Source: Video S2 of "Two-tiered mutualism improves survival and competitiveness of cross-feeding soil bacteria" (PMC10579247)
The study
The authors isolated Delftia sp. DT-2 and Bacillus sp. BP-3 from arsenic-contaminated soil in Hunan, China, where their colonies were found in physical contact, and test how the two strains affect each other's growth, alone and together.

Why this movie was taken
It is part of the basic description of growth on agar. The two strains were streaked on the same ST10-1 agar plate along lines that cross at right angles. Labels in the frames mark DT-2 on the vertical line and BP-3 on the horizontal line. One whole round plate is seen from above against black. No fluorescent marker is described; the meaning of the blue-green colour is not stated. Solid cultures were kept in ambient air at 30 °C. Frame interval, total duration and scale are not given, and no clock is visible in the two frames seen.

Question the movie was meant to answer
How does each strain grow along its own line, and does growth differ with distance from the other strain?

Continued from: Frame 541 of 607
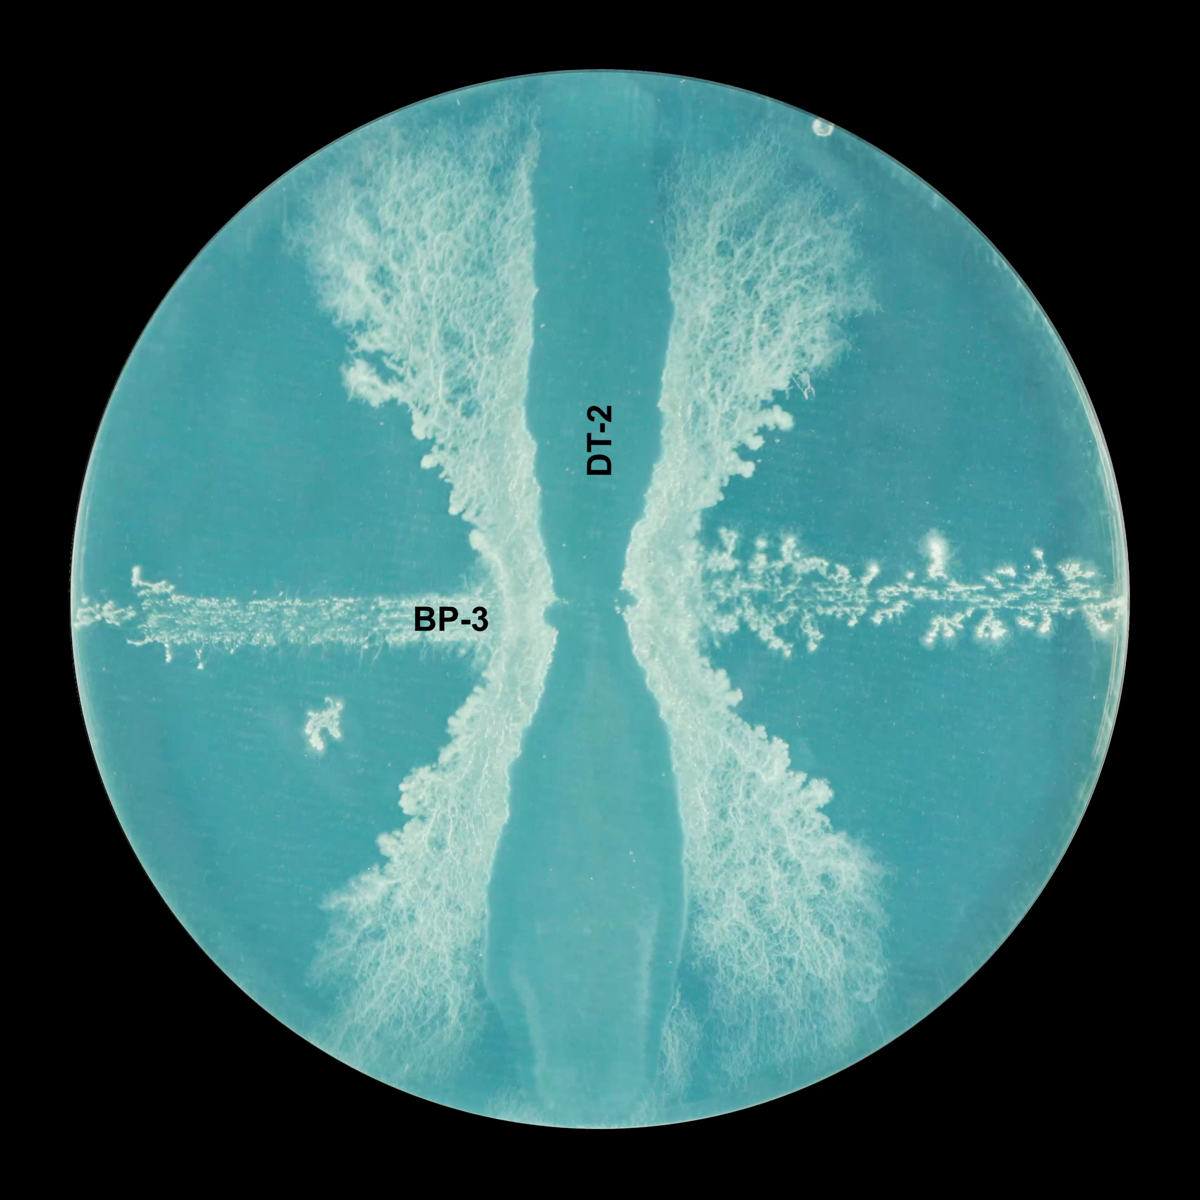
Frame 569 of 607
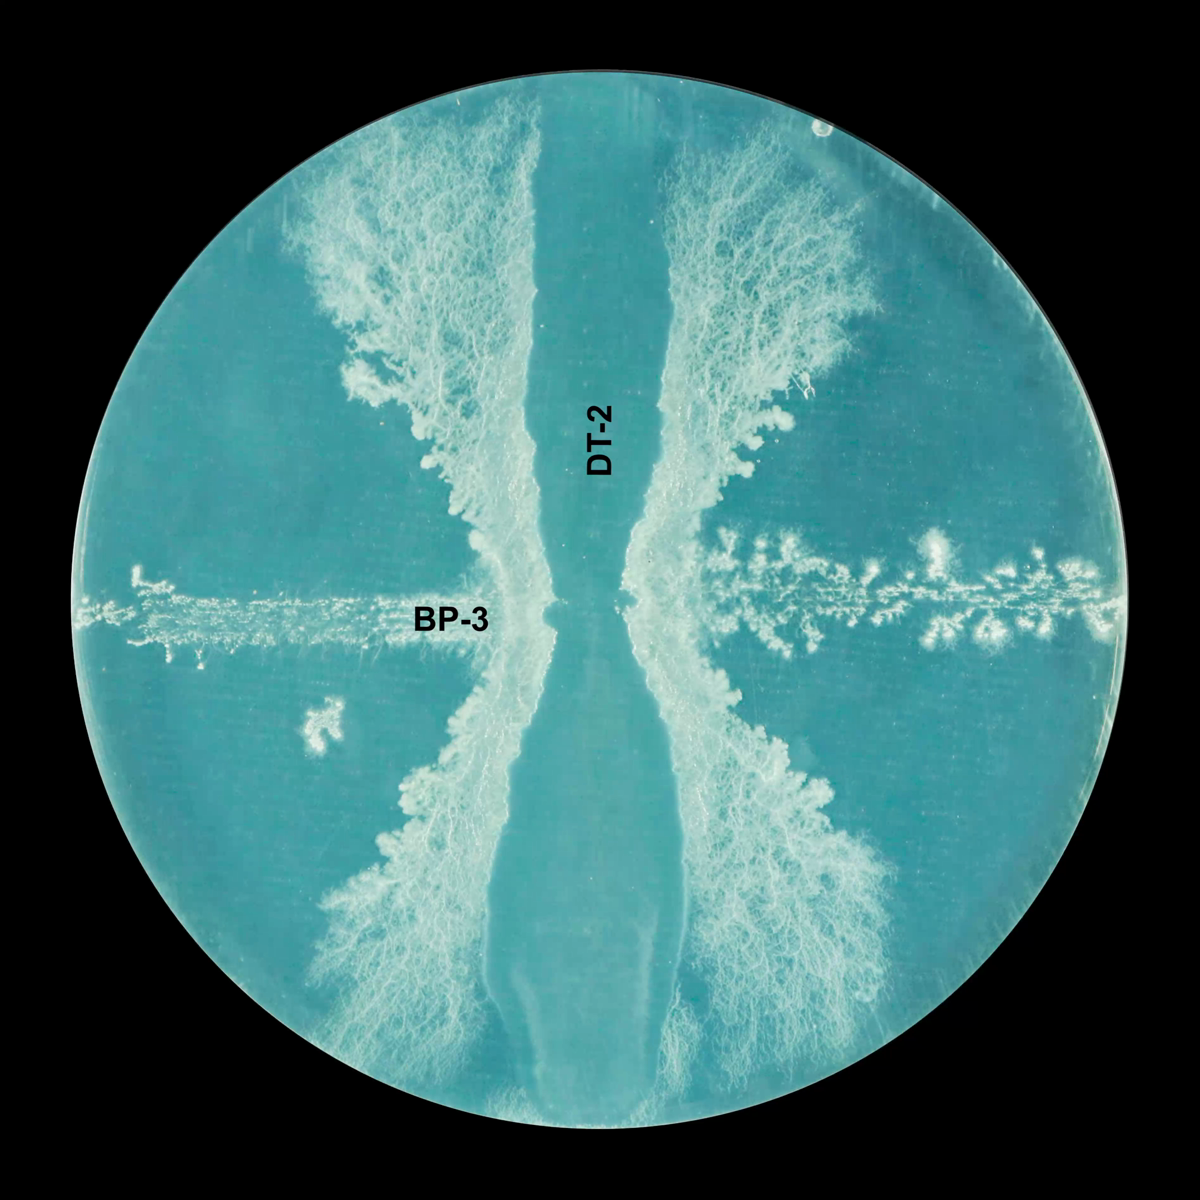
BP-3's fans now read as a dense, distinct mesh reaching almost to the rim, as the later photograph comes fully into view. Separate strands at the edge and close packing behind still suggest that daughter cells fill the gaps between chains, but the sharpening itself is not a new phase of growth. Beside the narrowing outer DT-2 band, the plume thickens and BP-3 strands appear along the rim on both sides of DT-2's end, so growth continues along that border.

On the sparse arm, several distal tufts broaden and gain fine radiating edges while their cores persist. The isolated tuft enlarges as well, by about a third in this interval. Condensation would be unlikely to follow each tuft this way, so my earlier view that these cells were lastingly arrested now looks wrong: they are probably spreading again. Along the sparse arm the response is strongest well away from DT-2, which argues against a simple growth-promoting front spreading outward from it. Local nutrients, moisture or slow adaptation could explain it. The denser arm changes least. DT-2's margins stay fixed, and BP-3 still does not visibly enter its band.

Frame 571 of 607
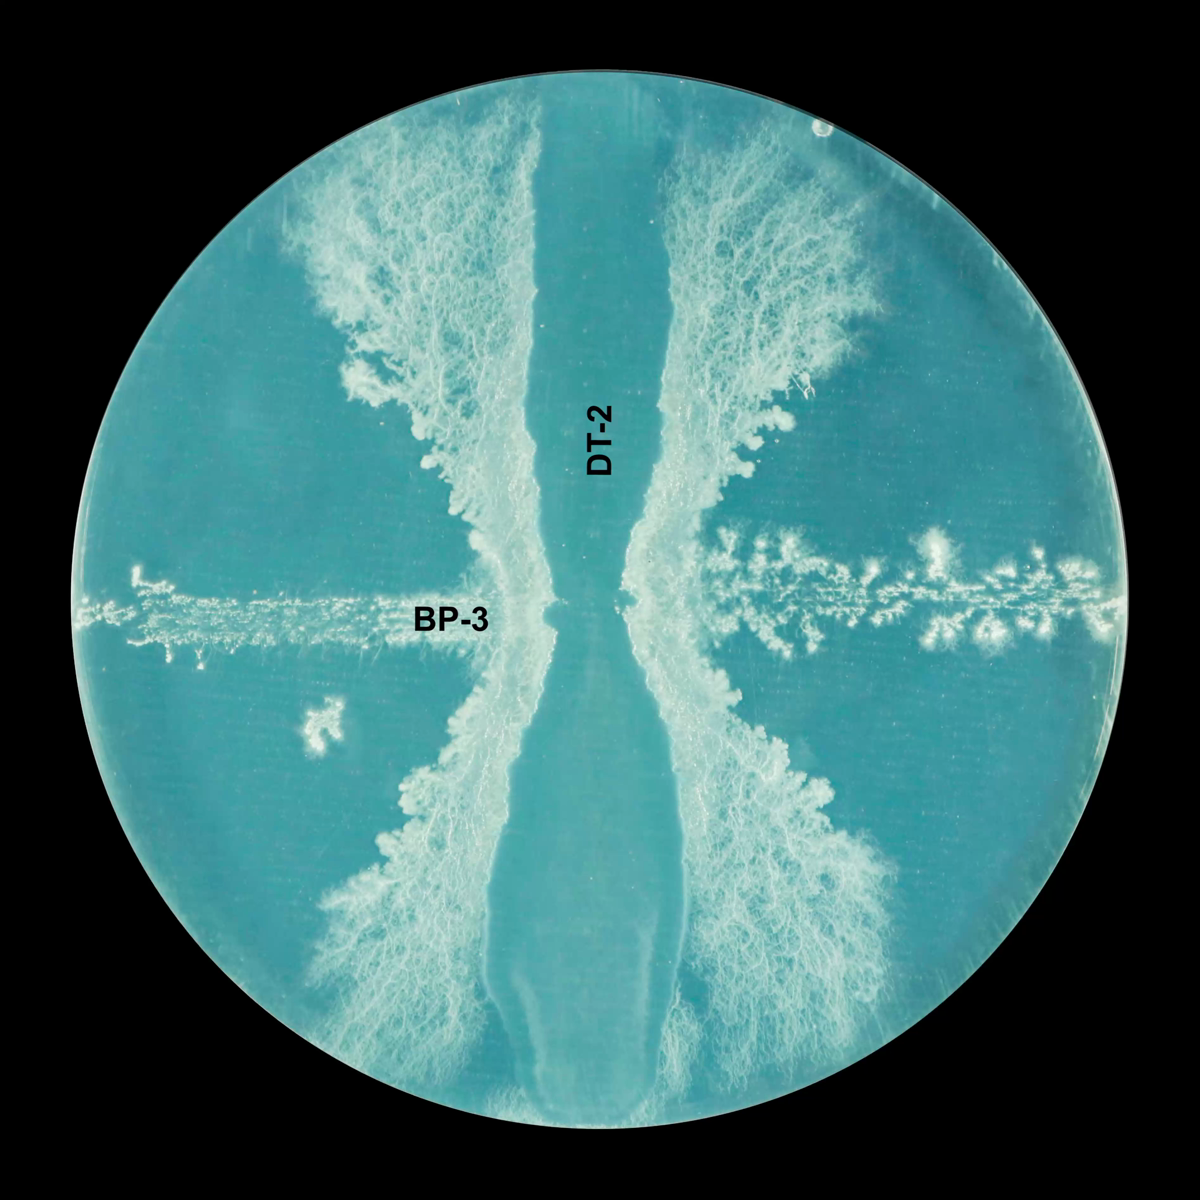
BP-3 keeps its layout over these two frames. The revived tufts on the sparse arm look a little fuller, but a new dissolve has begun and the image is refreshed here, so neither growth nor its absence can be read from the step. Their bright cores and fine radiating edges persist around individual tufts, so real colony growth remains likelier than passing condensation.

Smaller, soft-edged tufts also sit close to the dense wing, while the widest fringes lie farther out. Regrowth therefore does not simply follow distance from DT-2, and tuft-to-tuft differences in open agar, local nutrients or surviving active cells probably matter too.

The wing fans, their older lobes and the denser arm hold their outlines. DT-2's margins do not measurably move, and BP-3 still does not visibly enter its band.

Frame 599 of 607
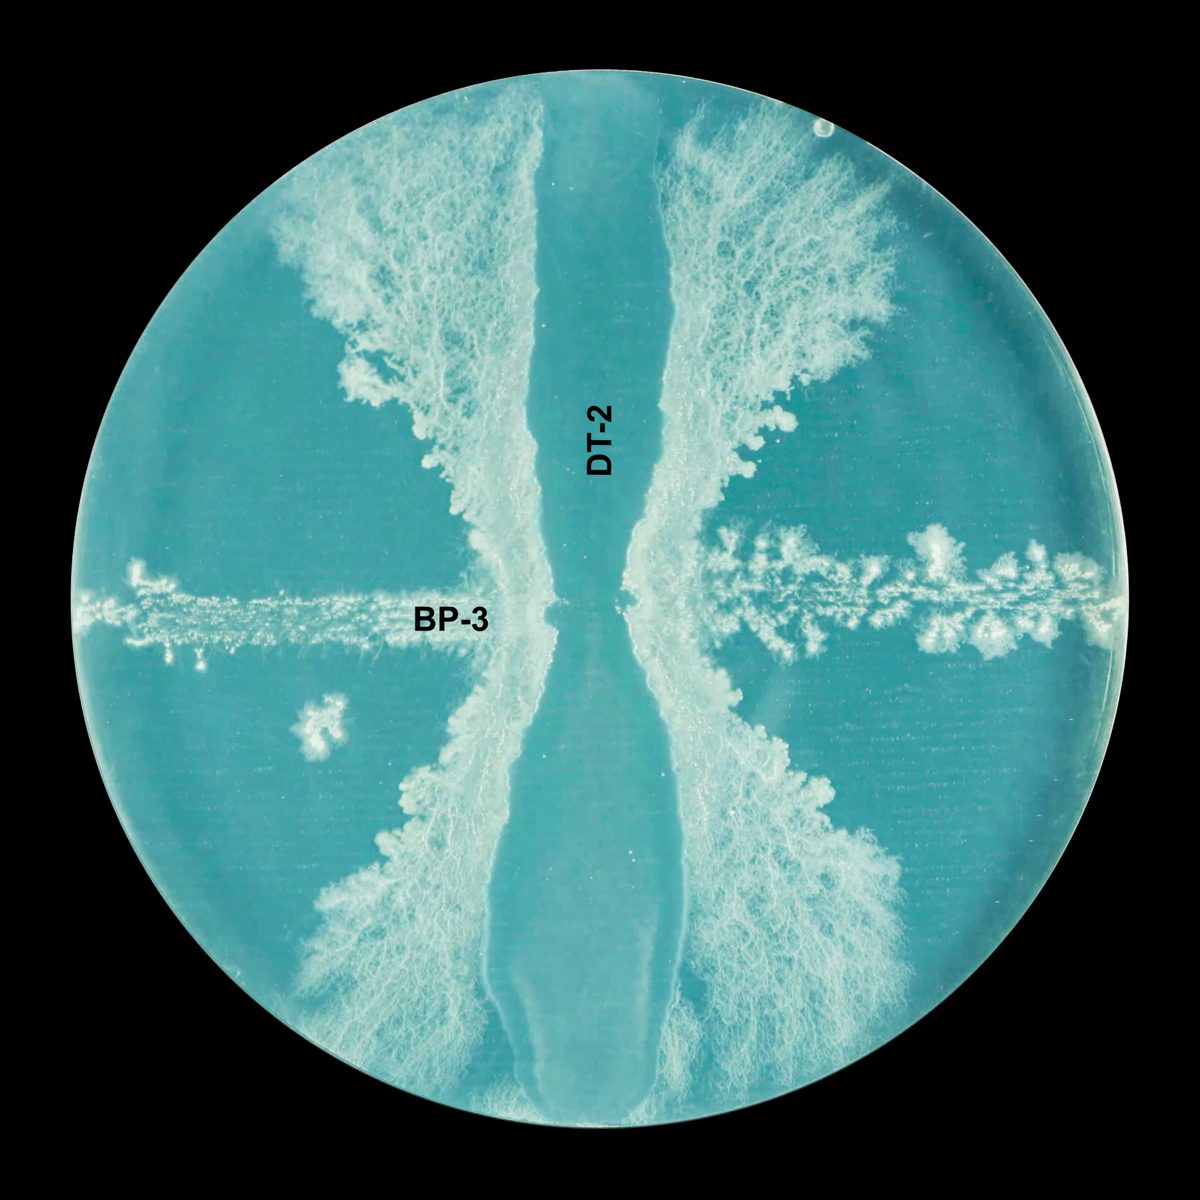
BP-3 now spreads from its old tufts as well as from the wings. On the sparse arm the radiating fringes widen into rounded, better-defined lobes, with separate fine strands at their edges and dense growth behind, the same architecture as the wing margins. This makes real regrowth far likelier than condensation, and suggests that BP-3 builds colonies this way even where DT-2 is distant. The fans beside DT-2 reach slightly farther toward the rim and become denser. The interval is mostly one dissolve to a later photograph, so the order in which spreading and thickening appear carries no timing.

The isolated tuft, already enlarging, gains roughly another fifth, and a few tufts near the rim on the denser arm gain soft, wider edges. Late regrowth on both sides of DT-2 fits a plate-wide change, such as moisture, or slow adaptation, though a DT-2 product spread throughout the agar remains possible. The largest BP-3 mass still lies along DT-2's flanks. DT-2's margins and inset ridge hold, and BP-3 does not visibly enter its band.

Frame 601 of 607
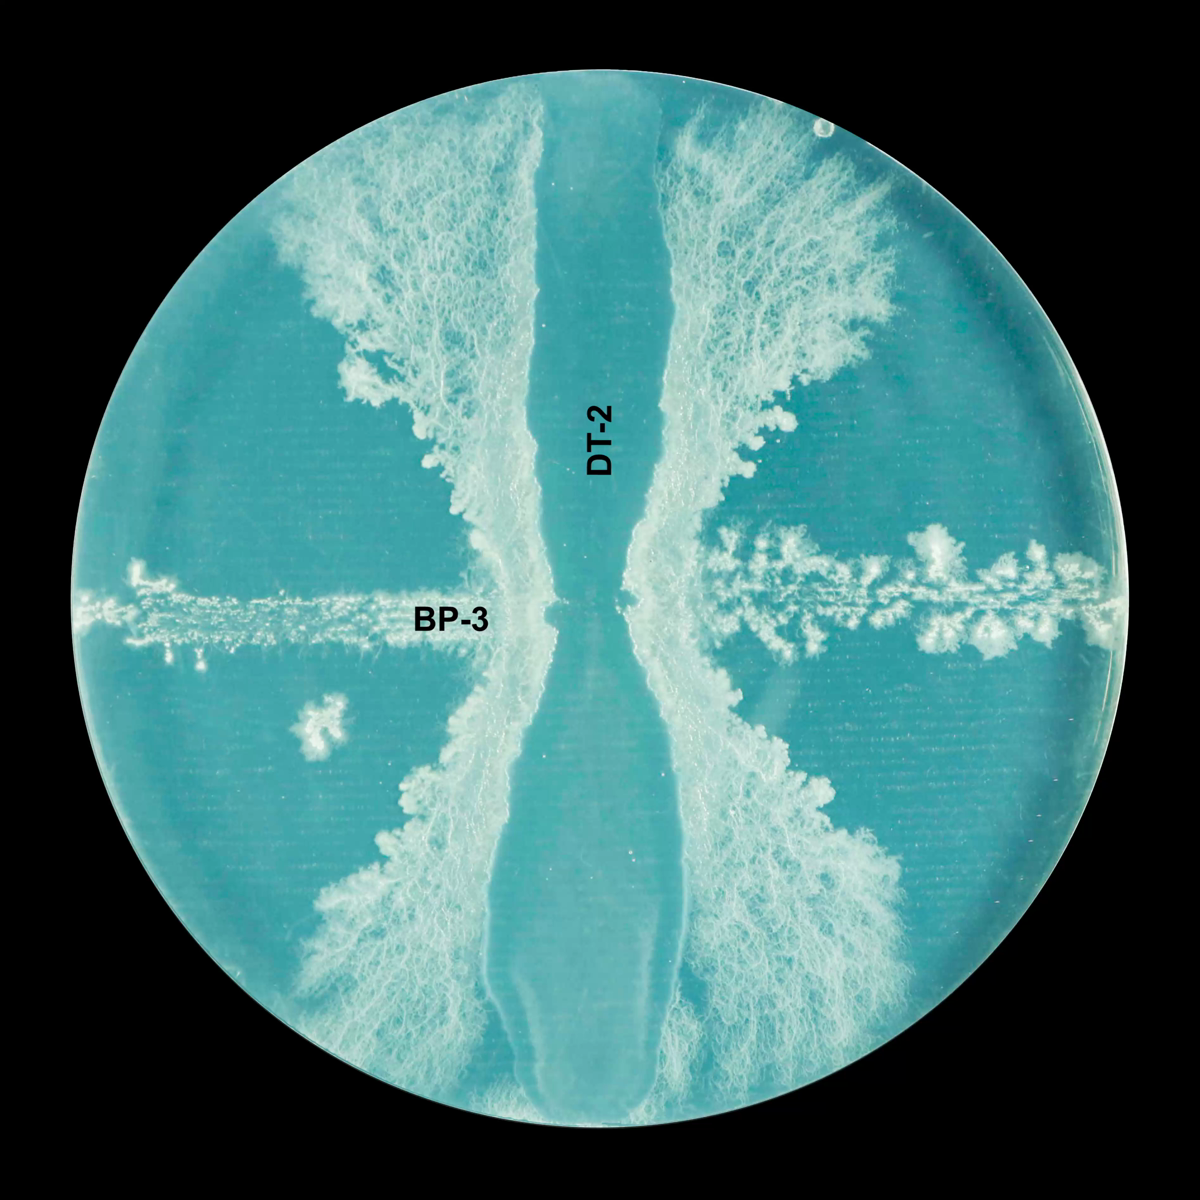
BP-3 shows no growth that can be measured over these two frames. The last photograph simply becomes fully visible, so the slightly brighter fringes cannot be read as thickening, nor the steady outlines as a resting colony.

The held pattern does show which BP-3 cells managed to regrow. The broad lobes sit on the outer sides of the sparse arm, facing open agar, whereas the thin strands along its middle remain narrow, and tufts beside the dense wing are smaller than the largest ones farther out. Cells in the middle or near the wing probably share nutrients already drawn down by their neighbours, although differences in moisture or in surviving active cells could give the same layout.

DT-2 keeps its margins and BP-3 does not visibly enter its band, so this interval cannot separate feeding by DT-2 from removal of an inhibitor.

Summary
DT-2 and BP-3 share one agar sheet, so each can alter the nutrients and diffusing molecules available to the other. Neither strain had visible growth at frame 1. By frame 77, DT-2 formed a smooth band and BP-3 branching tufts, densest beside it. By frame 149, distal BP-3 had nearly stopped spreading while cells flanking DT-2 kept expanding; by frame 239 they had built wings along both flanks. The wings then kept lengthening to the rim, with separate strands, probably chains of cells, at the margin and a close mesh behind. After about frame 400 the tips also fanned toward the rim. Distal tufts on the sparse arm and the isolated tuft spread again from about frames 515–569. DT-2 roughly doubled its width beyond the crossing, then stopped where BP-3 lined its flanks, and BP-3 never visibly entered its band. DT-2 probably supplies a nutrient or growth factor, or removes an inhibitor, while its occupied surface may exclude BP-3. The movie dissolves between about twenty photographs of unknown spacing, so it gives order but not rates.

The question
The movie answers this partly: clearly for BP-3's pattern, weakly for DT-2, and not for mechanism. BP-3 grows far more beside DT-2 than farther along its own line, on both arms (frames 149, 239 and 389). The paper's companion movie agrees: in all three pairs of spots, BP-3 first spreads on the side facing DT-2 and follows DT-2's edge, with only small late outgrowths on the far side. The late distal regrowth (frames 539–601) shows that distance delays or limits spread but does not prevent it. DT-2 grows along its whole line, narrow between the BP-3 wings, widest just beyond them and narrower again toward both rims (frames 209–389). That could reflect confinement plus a benefit from BP-3, or uneven streaking; DT-2 spots in the companion movie do not bulge toward BP-3. Neither movie has a single-strain control.

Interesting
First, distal cells spread again after holding their outlines for most of the movie, mostly at outward-facing tufts, together with the isolated tuft (frames 515–601). The isolated tuft's strands had meanwhile thickened slowly in place, so its cells were probably not fully arrested. They may be slowly adapting, germinating from spores, or responding to accumulated DT-2 products. Regrowth is likely real; the cause is open. Sample tufts for spores and viability, and repeat without DT-2.

Second, the border stays sharp: BP-3's older inner margin hardly moves while its outer front crosses much of the plate (frames 239–601). Nutrient depletion, physical blocking or a contact-dependent inhibitor could explain it. The exclusion is clear at this resolution, though sparse BP-3 could be hidden. Plate samples from the band, image labelled strains, and test cell-free DT-2 supernatant.

Third, DT-2 forms a late, bright ridge set in from its edge in the outer part of one half of its line, which BP-3 reaches last (frames 515–601). In the companion movie two of three DT-2 spots form a similar ridge on the side away from BP-3. DT-2 cells may pile up where BP-3 has not yet drawn down nutrients, but packing or matrix could look the same. I am confident of the ridge, not of its cause. Section the band and count cells across it, with and without BP-3.

The apparent pulses at the wing tips (frames 331–361, 441–465 and 515–541) are photographs fading into one another. Evenly timed photographs would be needed to tell whether BP-3 advances steadily or in cycles.

